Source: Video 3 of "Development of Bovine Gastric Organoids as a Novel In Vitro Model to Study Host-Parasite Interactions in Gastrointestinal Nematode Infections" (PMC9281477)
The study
The authors grow organoids from gastric glands of the calf abomasum (the gastric stomach) in Matrigel and use them to study early interactions between the gastric epithelium and Ostertagia ostertagi, a parasitic nematode of cattle. Gastrointestinal organoids are generally a single epithelial layer around a central lumen.

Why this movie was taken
It compares organoids cultured with and without live parasites. Left panel ("Ctrl"): day 7 organoids given larva-free medium. Right panel ("Oost_L3"): day 7 organoids with exsheathed third-stage larvae (exL3), about 100 added per well; larvae need not be visible in this cropped field. Transmitted-light microscopy with a 5x phase objective, no fluorescent markers. One image per hour for 23 h, 24 frames; the clock is printed at top left, and 0 h is described as pre-worm exposure. Scale bar 100 µm.

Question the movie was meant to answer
Does the appearance of the organoids change over 23 h, how and when, and does it differ between the two panels?

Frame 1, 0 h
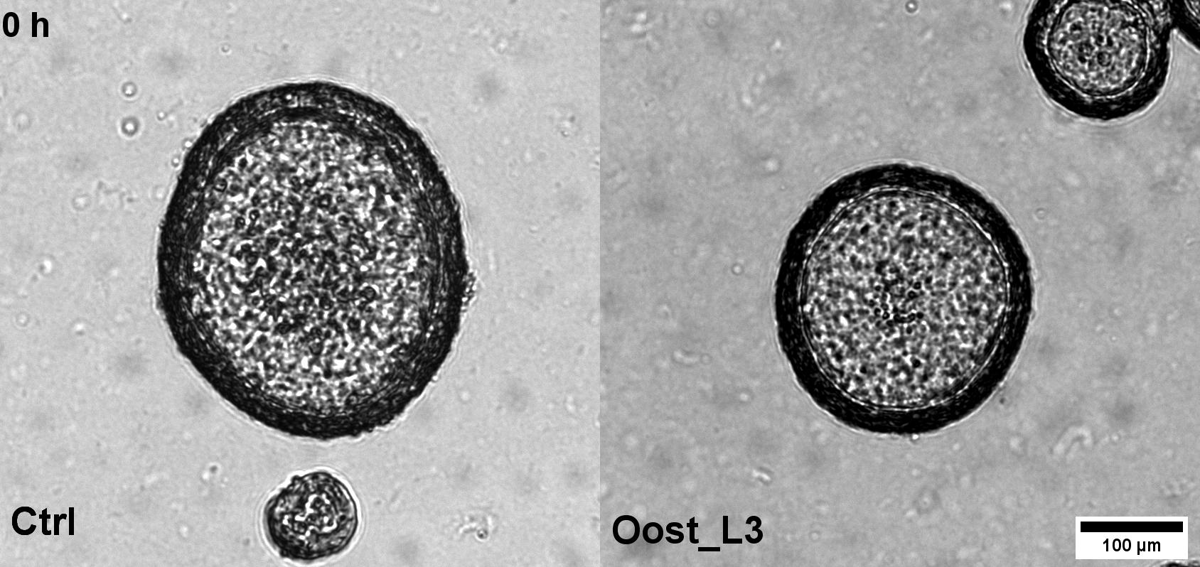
Each organoid is a closed sphere of calf gastric epithelium grown from gland cells, normally a single layer with its basal side on the Matrigel and its apical side facing a sealed lumen. In such cysts, tight junctions hold back leakage while ion transport draws water inward, so luminal pressure stretches the wall and division adds cells to it. In the animal, *Ostertagia* third-stage larvae enter gastric glands from the stomach lumen; larvae added outside these organoids would meet the basal side first. The experiment asks whether live larvae, or products they release, alter the epithelium's shape, barrier or fluid balance.

At 0 h, before exposure, the main organoids in both panels are inflated and intact. Their walls, seen edge-on, form a continuous dark rim, thickened optically by the sphere's curvature, and the smooth, round outlines suggest a lumen under pressure. The speckle inside is probably mostly roof and floor cells seen face-on, perhaps with some shed cells. The control organoid is larger (about 300 by 350 µm, against roughly 250 µm) and slightly oval, and its small neighbour is dense with little clear lumen. No larva is visible, so these differences are baseline variation, and each organoid is best compared with itself.

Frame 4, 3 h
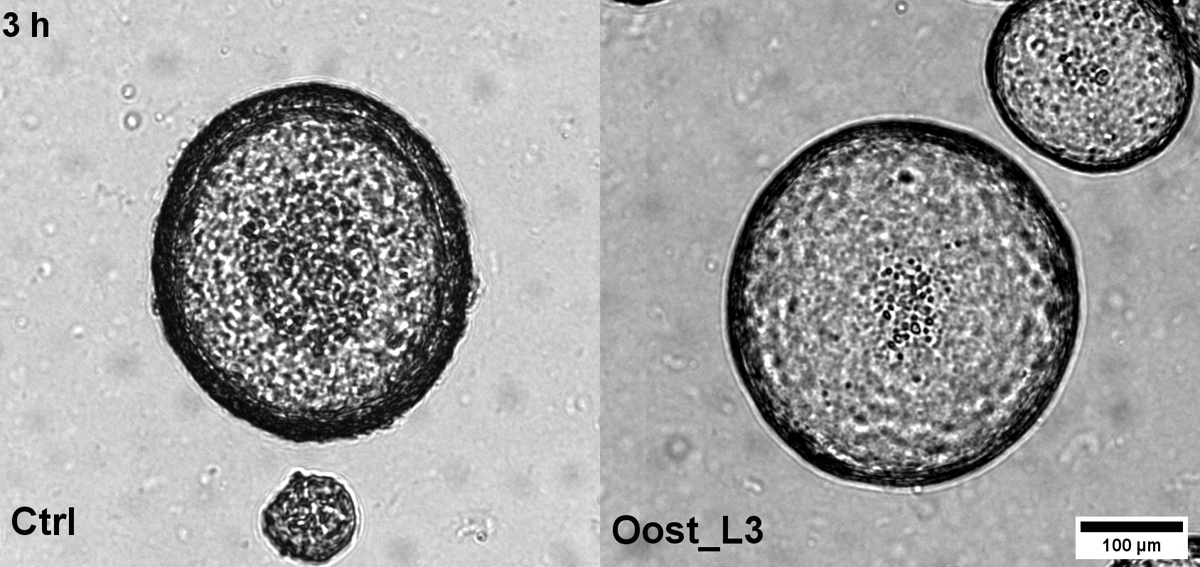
The organoids in the larva well are taking up fluid and stretching their epithelium, while the controls barely change. The main exposed organoid widens from about 250 to 345 µm, slowly in the first hour and then faster. For a sphere, that is roughly 2.6 times the volume and nearly twice the wall area. Cell division could hardly supply that much wall in 3 h, so existing cells must be flattening, which fits the thinning rim. Its smooth outline argues that tight junctions still hold the lumen sealed.

Ion secretion, perhaps of chloride, with water following, is the likely driver; in human gallbladder organoids, forskolin causes swelling that needs chloride (PMC9171199). Its neighbour widens by a similar proportion, from about 140 to 200 µm. The walls of two further, mostly hidden organoids also advance into view, one of them by about 25 µm, so at least four appear to swell together. That suggests a well-wide cue such as larval products rather than entry by one larva. No larva is visible, however, and differences in medium, osmolarity or organoid maturity remain possible. The large control widens only about 4%, and its dense neighbour does not grow.

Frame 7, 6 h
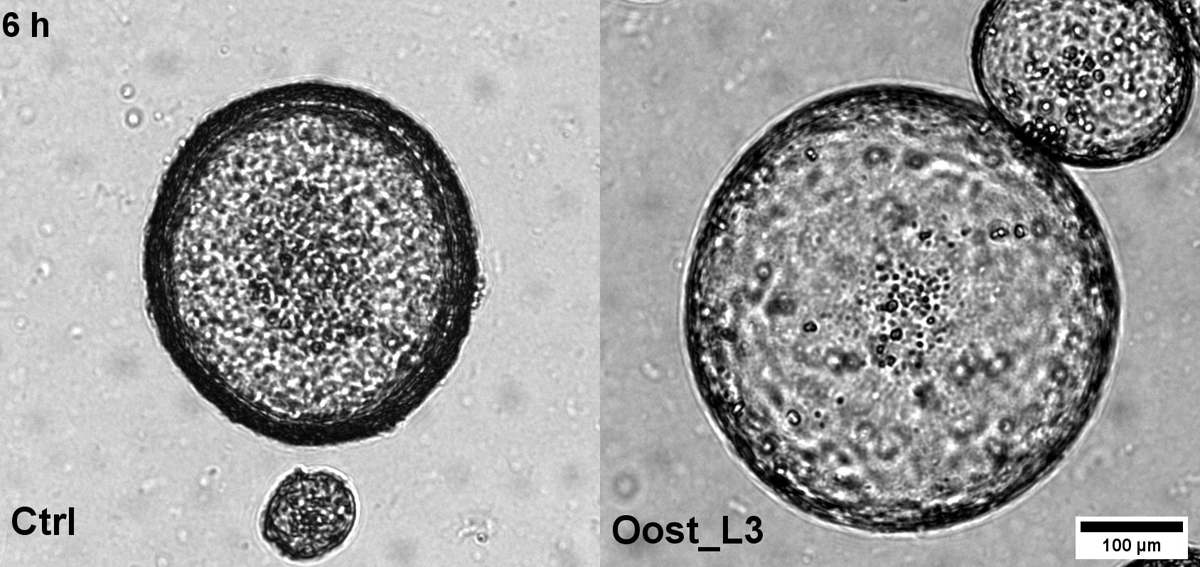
The epithelium in the larva well keeps stretching as its lumen fills, but signs of strain now appear. The main exposed organoid widens from about 345 to 425 µm, adding roughly 80% to its volume and half again to its wall area, and widening slows in the last hour. Falling secretion, rising wall tension or a small leak could each explain that slowing. The outline stays smooth, so there is no sign of gross rupture.

From 5 h, and more clearly at 6 h, separate rounded, refractile bodies appear across this organoid. They are probably cells rounding up or extruding from the overstretched layer, though lumenal debris or mucus is possible. The neighbour swells to roughly 225 µm and meets it by 4 h, then shrinks by 5 h, losing perhaps a quarter of its volume as its lower wall draws back about 20 µm and similar bodies collect by the contact. By 6 h it is refilling, to about 220 µm. A brief leak that closes again would fit; compression could help. Another organoid, at the upper edge of the field, also draws its wall back out of view after 4 h.

The large control widens only about 4–5% and keeps its thick wall, while its dense neighbour is unchanged. Still no larva is visible, so the cause remains unresolved.

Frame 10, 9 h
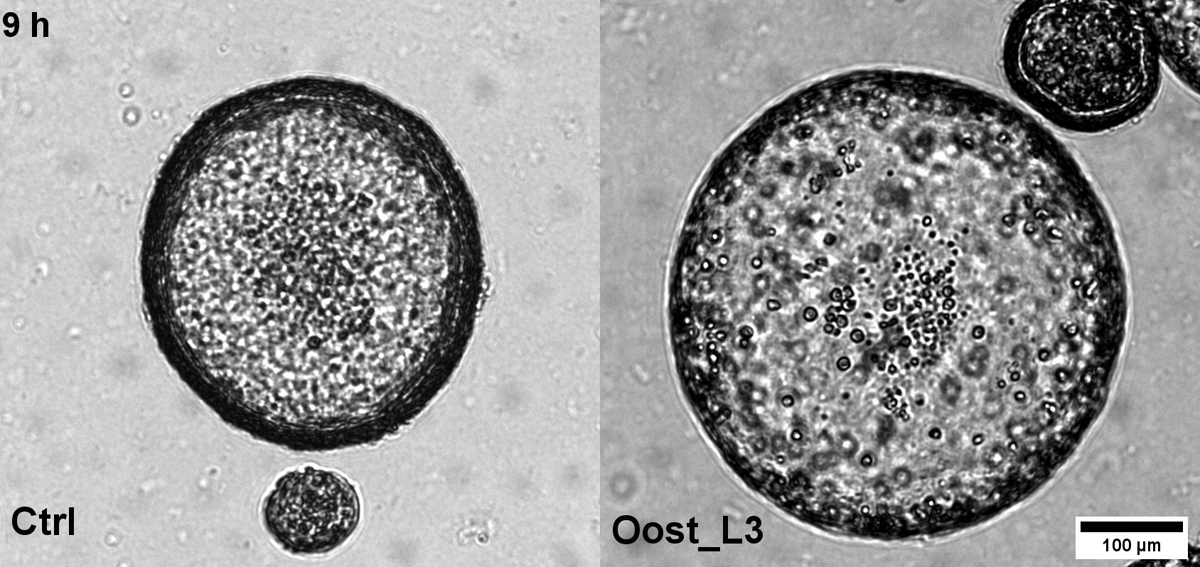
The neighbouring organoid in the larva well suddenly loses its lumen fluid. It keeps filling to about 230 µm at 7 h, but by 8 h it has shrunk to about 155 µm wide, losing roughly 70% of its volume if spherical, and it stays that size at 9 h. Its wall recoils into a thick band around a smaller, darker interior, as expected when stretched cells regain height once pressure drops. A loss this fast points to a breach, probably where strained or extruding cells failed to keep the layer sealed, rather than to slow reabsorption. A third organoid, at the lower edge of the field, withdraws its wall just as abruptly between 6 and 7 h and advances again by 8–9 h, so sudden loss and refilling is probably not peculiar to one organoid. No tear or larva is visible, and inflated organoids in other systems also burst spontaneously. The neighbour's collapse favours a weakening barrier over compression.

The main exposed organoid widens only about 5% more and stays smooth, so it still holds pressure. Rounded bodies multiply across it; those massed centrally may be shed cells settled on the lumen floor. The large control widens about 2%, without comparable shedding.

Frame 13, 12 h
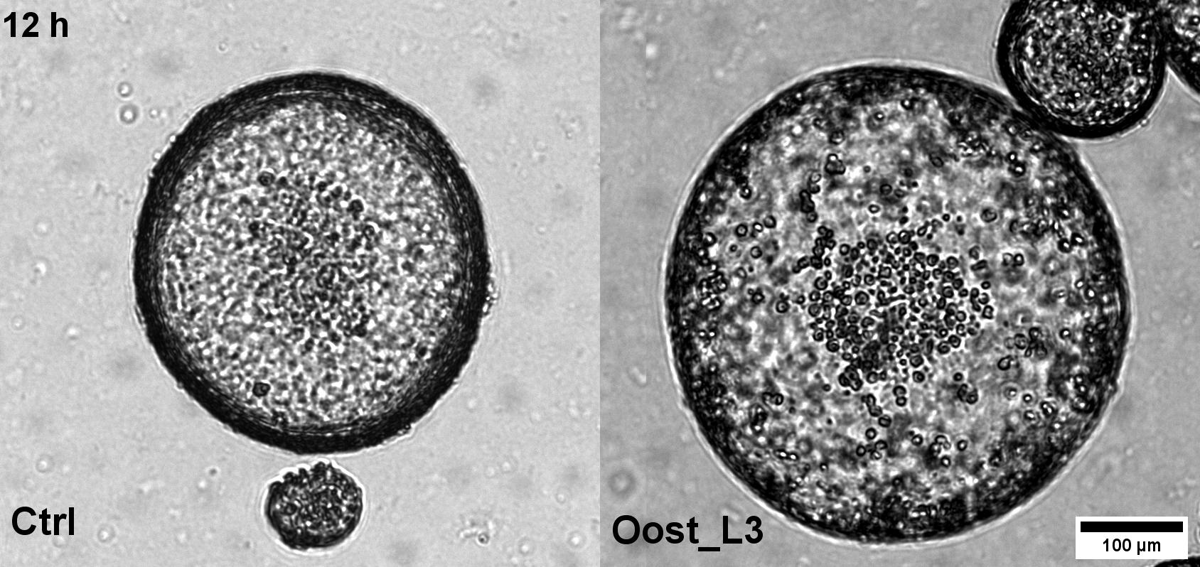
The main exposed organoid now does more shedding than stretching. It ends the interval only 1–2% wider, after a small dip at 10 h that it regains by 11 h, so any fluid loss was brief and the epithelium still seals its lumen. Meanwhile the rounded bodies at its centre merge and accumulate into a patch about 175 µm across. Most are roughly 10 µm wide, so they are probably extruded cells or fragments settling on the lowest part of the lumen floor, although a focus shift could exaggerate their number. Extrusion can occur without leakage if neighbouring cells close in beneath each departing cell.

The collapsed neighbour widens slightly, from about 155 to 165 µm, and its wall thins, suggesting that it has resealed and resumed filling. The organoid at the lower edge of the field withdraws again between 10 and 11 h and starts to return by 12 h, which looks like repeated loss and refilling, though only its edge is in view.

The large control widens about 4%, with a few distinct dark bodies appearing. Its small neighbour loses its round outline as cells bulge along the side facing it, perhaps from cell rounding or from the narrowing gap between them. Epithelial disturbance is therefore not exclusive to the larva well, where no larva is visible.

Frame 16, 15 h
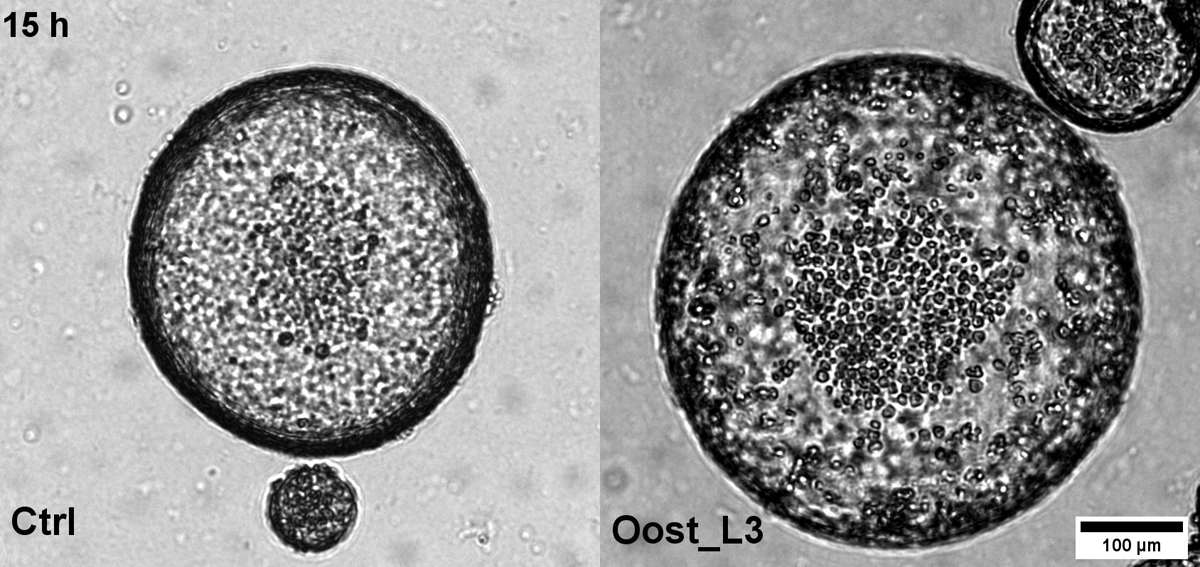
The main exposed organoid keeps shedding while its remaining epithelium still holds pressure. It widens 4–5%, from roughly 455 to 475 µm, adding around 15% to its volume, so net filling has resumed. The central patch spreads from about 175 to 210–220 µm. Its separate round bodies pack side by side, as shed cells would after settling on the lumen floor. Floor cells rounding up in place, or coming into sharper focus, could look similar. If these are lost cells, those left must stretch or divide to keep the wall closed.

The collapsed neighbour refills to about 180 µm, supporting resealing. Between 13 and 14 h it jumps about 25 µm away from the main organoid, leaving a clear gap, just as a further organoid that had been pressed against its far side leaves view. The main organoid barely grows in that hour, so a push from it is unlikely; the further organoid probably shrank or shifted and let the neighbour move into the space.

The large control widens about 3% without a comparable patch. Its small neighbour becomes rounder and smoother again, so its bulging at 12 h was temporary, probably remodelling rather than damage. No larva is visible.

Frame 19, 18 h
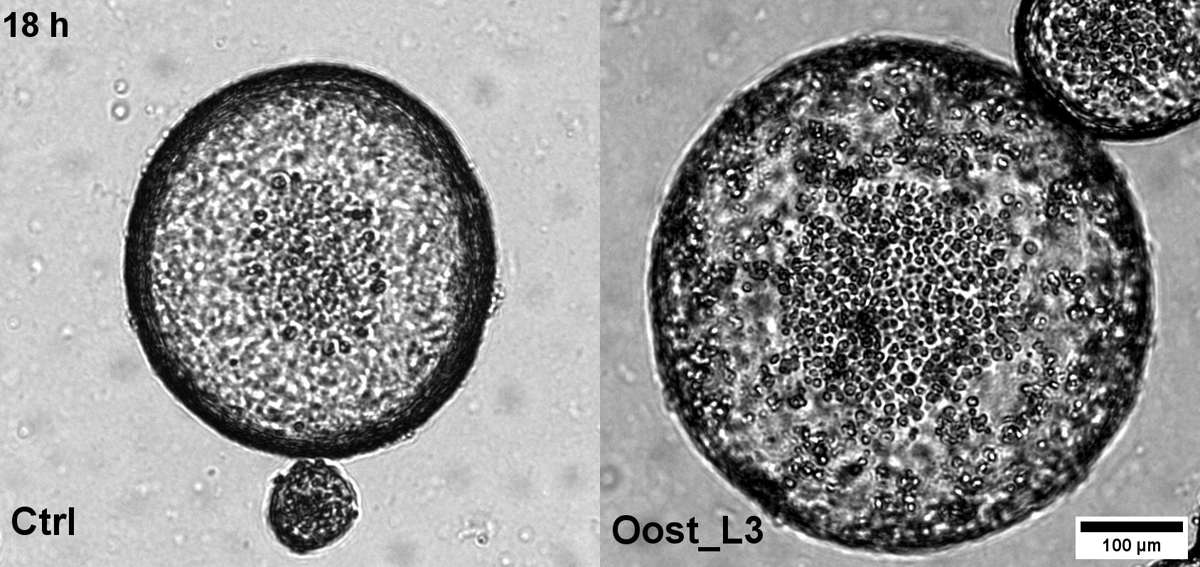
The main exposed organoid still keeps a closed, pressurised lumen while its shed material redistributes. It widens about 4%, from roughly 475 to 495 µm, in similar steps each hour, so net filling continues slowly. The central bodies reach perhaps 235 µm across. By 18 h they are less evenly packed, with a dense clump off centre, and the patch's edge blurs into clusters and pairs beyond it. Loose cells sticking together on the lumen floor would explain this, though rounding floor cells and focus remain alternatives.

The neighbour keeps refilling, from about 180 to 210 µm judged from its visible arc, and its wall advances until the two outlines overlap by 17 h. Recovery this steady means its epithelium is sealed and pumping again. The organoids may be pressed together or lie at different depths; no fusion is evident.

The large control widens about 2%, and by 16–17 h its slow growth brings it against its small neighbour, which is slightly bumpier again. Some of the large control's central dark bodies become more distinct. Mild shedding or focused floor cells could explain them, so the wells differ mainly in degree. No larva is visible.

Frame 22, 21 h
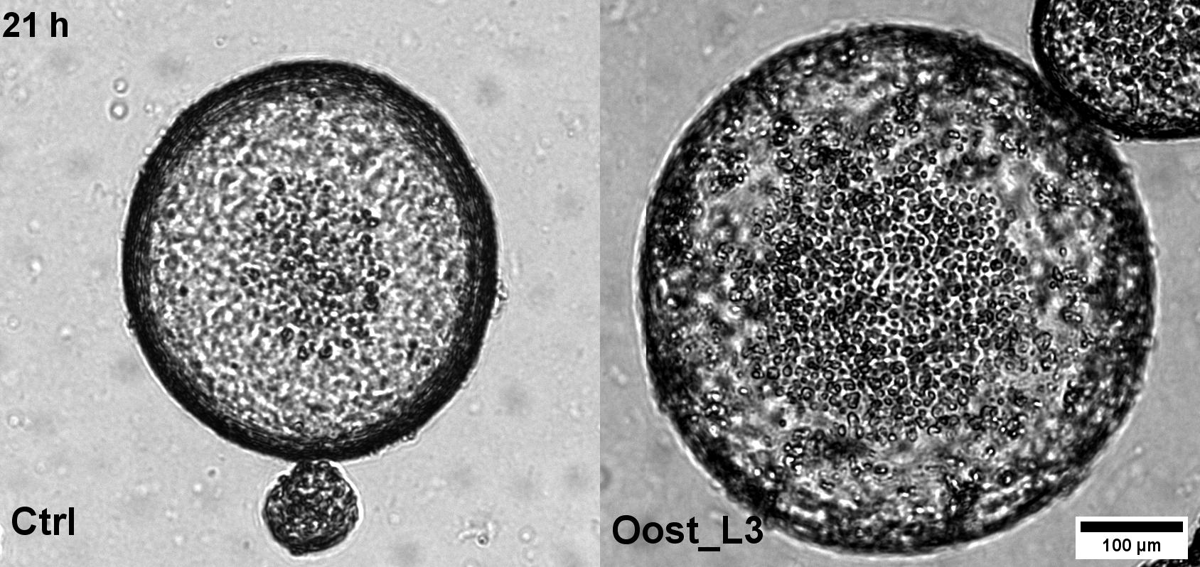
The main exposed organoid still seals and slowly fills its lumen while more loose material gathers inside. It widens 2–3%, from roughly 495 to 505–510 µm, in small hourly steps that add perhaps 9% to its volume. The central patch spreads from about 235 to 265–280 µm, and its off-centre clump gives way to more even crowding as its edge merges with outlying clusters. Newly extruded cells, or loose cells sliding down the curved floor, would fit. Rounded cells still attached to the floor, or a focus change, remain possible, and whether these cells are dead cannot be judged without a marker.

The neighbour's visible arc broadens to a diameter of about 220 µm by 19 h, close to its size before the collapse, and then holds. It moves outward by about 15 µm, mostly after 19 h, without collapsing. The expanding organoid probably pushes it.

The large control widens about 1–2% and keeps its thick wall; its central dark bodies stay sparse. Its small neighbour remains bumpy. No larva is visible.

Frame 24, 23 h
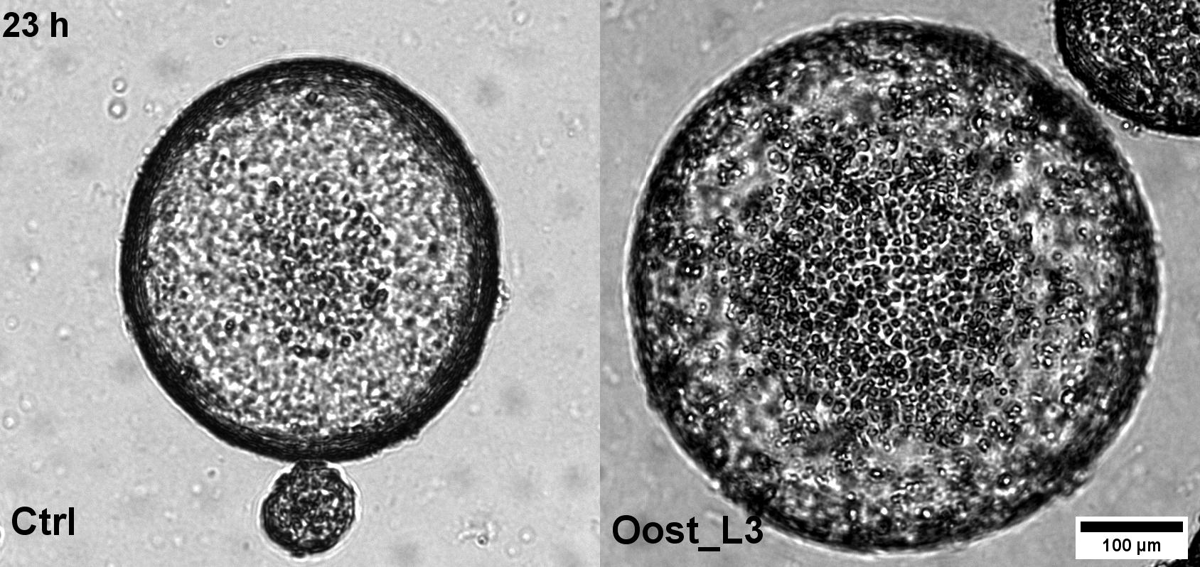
The main exposed organoid is still filling behind an intact epithelium at the end of the movie. It widens 2–3%, to roughly 520 µm, while its central bodies spread to perhaps 300 µm and merge further with outlying clusters and short chains. This fits continued extrusion or shed cells spreading over the floor, though focus could contribute.

The neighbour's near wall withdraws 20–25 µm, farther than the main organoid advances, and a thin gap opens between them. Its visible arc stays as broad as at 21 h, unlike the tight, small circle left by its collapse at 8 h, so the whole organoid has probably shifted rather than deflated. What moved it is unclear, since its far side lies outside the field.

The large control widens about 1% and keeps its thick wall, now flattening the side of its small neighbour that it touches. Over 23 h the large control widened about a quarter, whereas the exposed organoid doubled its diameter, roughly an eightfold volume gain, about half of it by 6 h. Larval products stimulating secretion could explain this, but no larva is visible and so few organoids cannot establish cause.

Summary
These organoids behave as sealed epithelial cysts: junctions hold fluid in, ion transport probably draws water inward, and luminal pressure stretches the wall. The main organoid in the larva well widened from about 250 to 425 µm by 6 h as its rim thinned, too fast for division alone, so its cells must have flattened. It then filled more slowly, with a brief dip at 10 h, reaching about 520 µm at 23 h. Diameter doubled and volume rose roughly eightfold, about half of that gain by 6 h. Rounded bodies appeared from 5–6 h and spread centrally to about 300 µm, probably extruded cells.

Its neighbour swelled, shrank briefly at 5 h, collapsed between 7 and 8 h, then refilled from about 155 to 220 µm by 19 h, close to its earlier size. Other organoids at the field's edge also advanced in the first 3 h, and at least one later withdrew and returned. The large control widened steadily by about a quarter without a dip and became rounder, its dark rim narrowing only from about 40 to 30 µm; its small neighbour stayed dense and was touched by it from 16–17 h.

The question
Yes, appearance changes, and the panels differ clearly. The larva-well organoids swell early (0–6 h), one collapses at 7–8 h, and the larger accumulates rounded bodies from 6 h onward (12, 18 and 23 h). The large control enlarges slowly, gaining perhaps 1.7-fold in volume, with only sparse dark bodies from 12 h and no collapse.

The movie alone answers only partly for a parasite effect: organoids are few, they differed at 0 h, no larva or contact is visible, and focus affects the interior. The same study's day 14 movie supports one. There, over 10 h, an organoid given larval products widens by about half and one with larvae by about a quarter, while the control and one given heat-inactivated products hardly change. These are chosen examples, but they argue against a simple effect of added fluid.

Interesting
1. At least four larva-well organoids appeared to swell together within 3 h, and in the day 14 movie heat removed the activity of larval products. A diffusible, heat-sensitive larval product stimulating secretion is therefore the leading explanation; the transport route is speculative. Replicate wells given fractionated products, with and without CFTR or other chloride-transport inhibitors, would test it.

2. The neighbour collapsed within an hour and then refilled almost fully, and an organoid at the field's edge withdrew twice and returned, suggesting that a stretched epithelium can breach and reseal repeatedly. I am confident of the neighbour's volume loss, moderately confident of the breach. Larvae of a related sheep nematode burrow through the wall of abomasal organoids into the lumen (PMC8456012), so entry is an alternative to bursting. Fluorescent dextran, labelled junctions and larvae, and imaging every few minutes would separate them.

3. Rounded bodies appeared as rapid stretching slowed and kept accumulating while the main organoid held pressure, suggesting extrusion without loss of the seal. I am moderately confident, since attached floor cells could look similar. Confocal stacks with membrane, nuclear, caspase and viability markers would distinguish these; inflating unexposed organoids, for example with forskolin if they respond, would test whether stretch alone causes shedding.

